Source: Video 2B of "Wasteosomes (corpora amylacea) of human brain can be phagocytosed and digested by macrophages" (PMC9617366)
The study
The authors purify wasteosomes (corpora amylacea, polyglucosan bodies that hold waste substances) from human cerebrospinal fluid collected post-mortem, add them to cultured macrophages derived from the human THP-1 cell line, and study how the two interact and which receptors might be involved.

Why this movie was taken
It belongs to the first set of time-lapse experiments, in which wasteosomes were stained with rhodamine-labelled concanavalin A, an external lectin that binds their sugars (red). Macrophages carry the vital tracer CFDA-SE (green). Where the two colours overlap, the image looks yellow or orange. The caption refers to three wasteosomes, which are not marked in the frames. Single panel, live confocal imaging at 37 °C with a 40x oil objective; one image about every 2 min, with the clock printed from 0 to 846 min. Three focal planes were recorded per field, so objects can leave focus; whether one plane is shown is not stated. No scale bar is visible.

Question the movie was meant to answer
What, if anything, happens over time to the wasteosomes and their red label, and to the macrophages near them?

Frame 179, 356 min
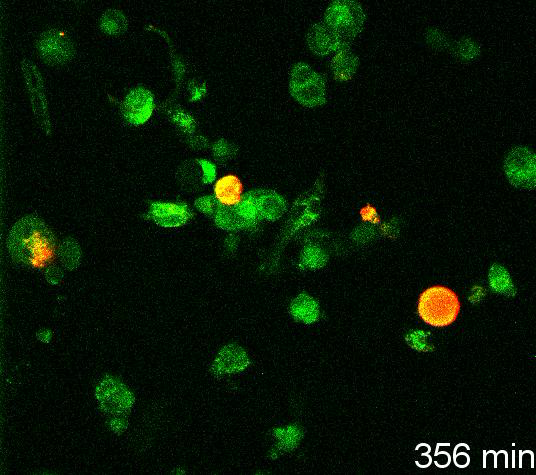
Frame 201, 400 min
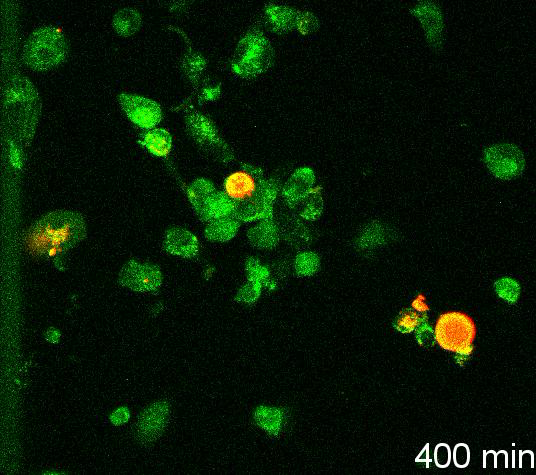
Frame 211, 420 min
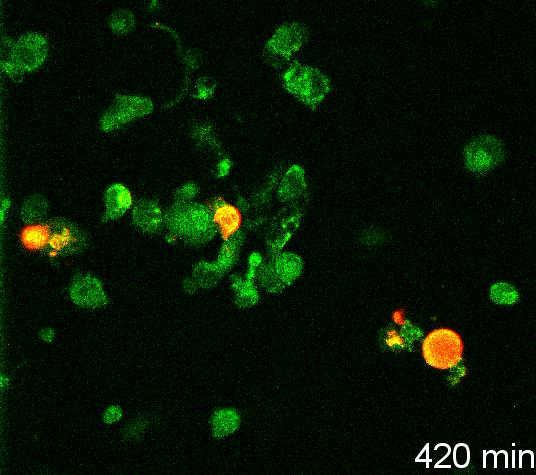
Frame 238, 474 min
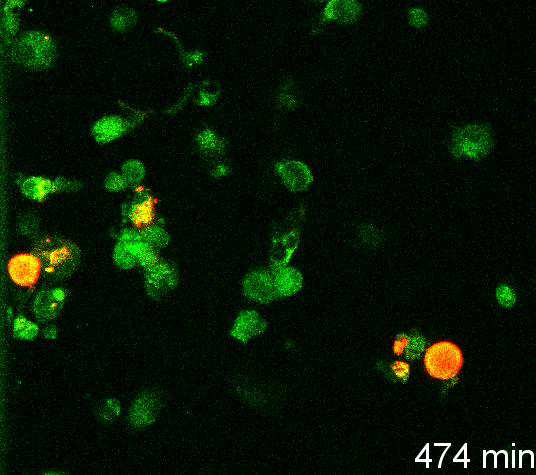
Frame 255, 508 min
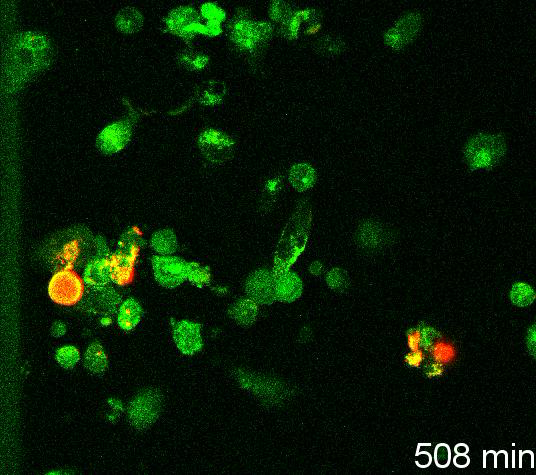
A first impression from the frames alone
A lectin particle trails one migrating macrophage for about eight hours. In the frames, a compact particle stays within about one cell width of the same label-filled macrophage from about 356-386 min to 846 min. It separates, touches again, swaps sides and follows the cell when it leaves the largest body near 570-600 min. Free debris should be left behind. A thin membrane thread or a sticky sugar strand, unresolved here, is the likely explanation. The macrophage does not finish taking the particle in despite repeated contact, which is unexpected for a piece much smaller than the cell.

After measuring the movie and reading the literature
A scrap keeps company with one macrophage
A small scrap pulled from a brain waste body stays beside what is probably one macrophage for hours and moves with it on two short journeys, but whether anything ties the two together was not shown.

What a tether would require was not shown. No cutting or membrane dye exists, the measured gap between cell and scrap had excess red in only 7 of 37 frames, and at the widest separation it was at background. Frame-by-frame motion correlations were inconsistent, and identity is broken at frames 264-283, where objects overlap. No further calls were available.

What is seen is this. A macrophage working on the middle wasteosome draws out lectin label and ends up beside a compact red scrap, already joined by a narrow neck at about 302-314 min. In 32 sampled frames the two can be separated in 18, and in 18 of 18 they lie 20-36 px apart; in 9 more they are merged and in 5 they lie in a clump. The scrap's green/red ratio follows that of the largest wasteosome and is well below that of the cell's contents, which favours wasteosome material. Area and brightness show no progressive loss. It is beside the cell at the end.

The scrap shares two of two journeys. It approaches the largest wasteosome, from 115 to 48 px, with the cell. Between 574 and 638 min it moves from 39 to 157 px away, while its spacing from the cell stays 22-36 px. Because this is relative to the wasteosome, the large stage jitter is not the cause. 'Trailing for eight hours' is too strong: after about 640 min the scrap hardly moves (6 px net over 18 samples) while the cell shifts around it, and for a long middle period both sit in a clump.

Necks or bridges are visible by eye at several times, so a link remains the best explanation, about 55%. Fragment swap or repeated re-contact is the main rival, about 25%. Cause, force and reason for non-uptake are untested, and the claim covers one pair.

Elsewhere, 1 of 4 time-lapses (Video 2A) has a shorter case by eye. Free red spots in Video 1A gave mixed results.

The paper prints the pair, unmarked, in Fig. 2B and says fragments are digested by several macrophages; passages read do not mention accompaniment without uptake. Thin processes that hold targets are known, from neutrophil cytonemes and macrophage filopodia. A sticky multivalent lectin makes adhesion unsurprising (inference). This is one new case of a known kind; full stacks with a membrane dye would decide it.

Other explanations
1. Chance re-contact with separate fragments, or a swap in the clump (about 25%). For: overlap and several red pieces at 264-283, another green cell beside it at 208-262, no link in the gap at 285-292. Against: journey 2 can be followed in consecutive views with stable spacing and no other similar pair nearby.
2. Part of the cell, such as a lectin-capped rear (about 8%). For: necks, rear position during travel. Against: wasteosome-like ratio, dark gap at 285-292, origin at the wasteosome.
3. Passive drift or local flow (about 6%). For: large common jitter, some free red spots move. Against: about 120 px of motion relative to the largest wasteosome in 64 min together with the cell.
4. A second dim or out-of-focus macrophage holds it (about 6%). For: green cap on it at 214-250. Against: no green partner at 286-308.

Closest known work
Nearest opened: PMC3736131 (passages). Neutrophil cytonemes tether and reel in bacteria; substrate-bound targets slow or halt retraction. Same: a target held at a distance by a thin process. Differs: neutrophils and bacteria, and a link that is seen; hours-long company with a moving cell is not in the passages read.
PMC3791455 (passages): macrophage filopodia hold E. coli by long-lived lectin-glycan contacts until a lamellipodium lifts them; filopodia cited as phagocytic tentacles. Differs: uptake follows.
PMC9617366 (source): same particle shown; fragmentation and pulling by a lamellipodium reported.
PMC13117700 and PMC11838726 (abstracts only): membrane extension on microneedles; macrophage nibbling.
Left as new: one wasteosome fragment that stays beside a probably single macrophage for hours with little size change.

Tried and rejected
Cell trackers failed: markers jumped to the particle or other cells. The last found the cell in 26 of 27, 25 of 60 and 13 of 71 frames, with visible errors on its overlay. Its correlations and its cell positions are therefore not used as support; the inconsistent values are reported above. Gap profile: excess red in 7 of 37 frames; for gaps wider than 26 px in frames 354-424 (n 7) red is 20.2 against control 9.3, which favours a bridge there, but green is 23.9 against 24.6, and at 293-345 (n 8) red is 2.5 against 13.6, which does not. Because it uses the same cell positions it is weak both ways. Cross-movie scan is insensitive. My first version gave a net particle motion of 7 px for frames 354-424; the tool output is a vector (-7, 7), about 10 px.

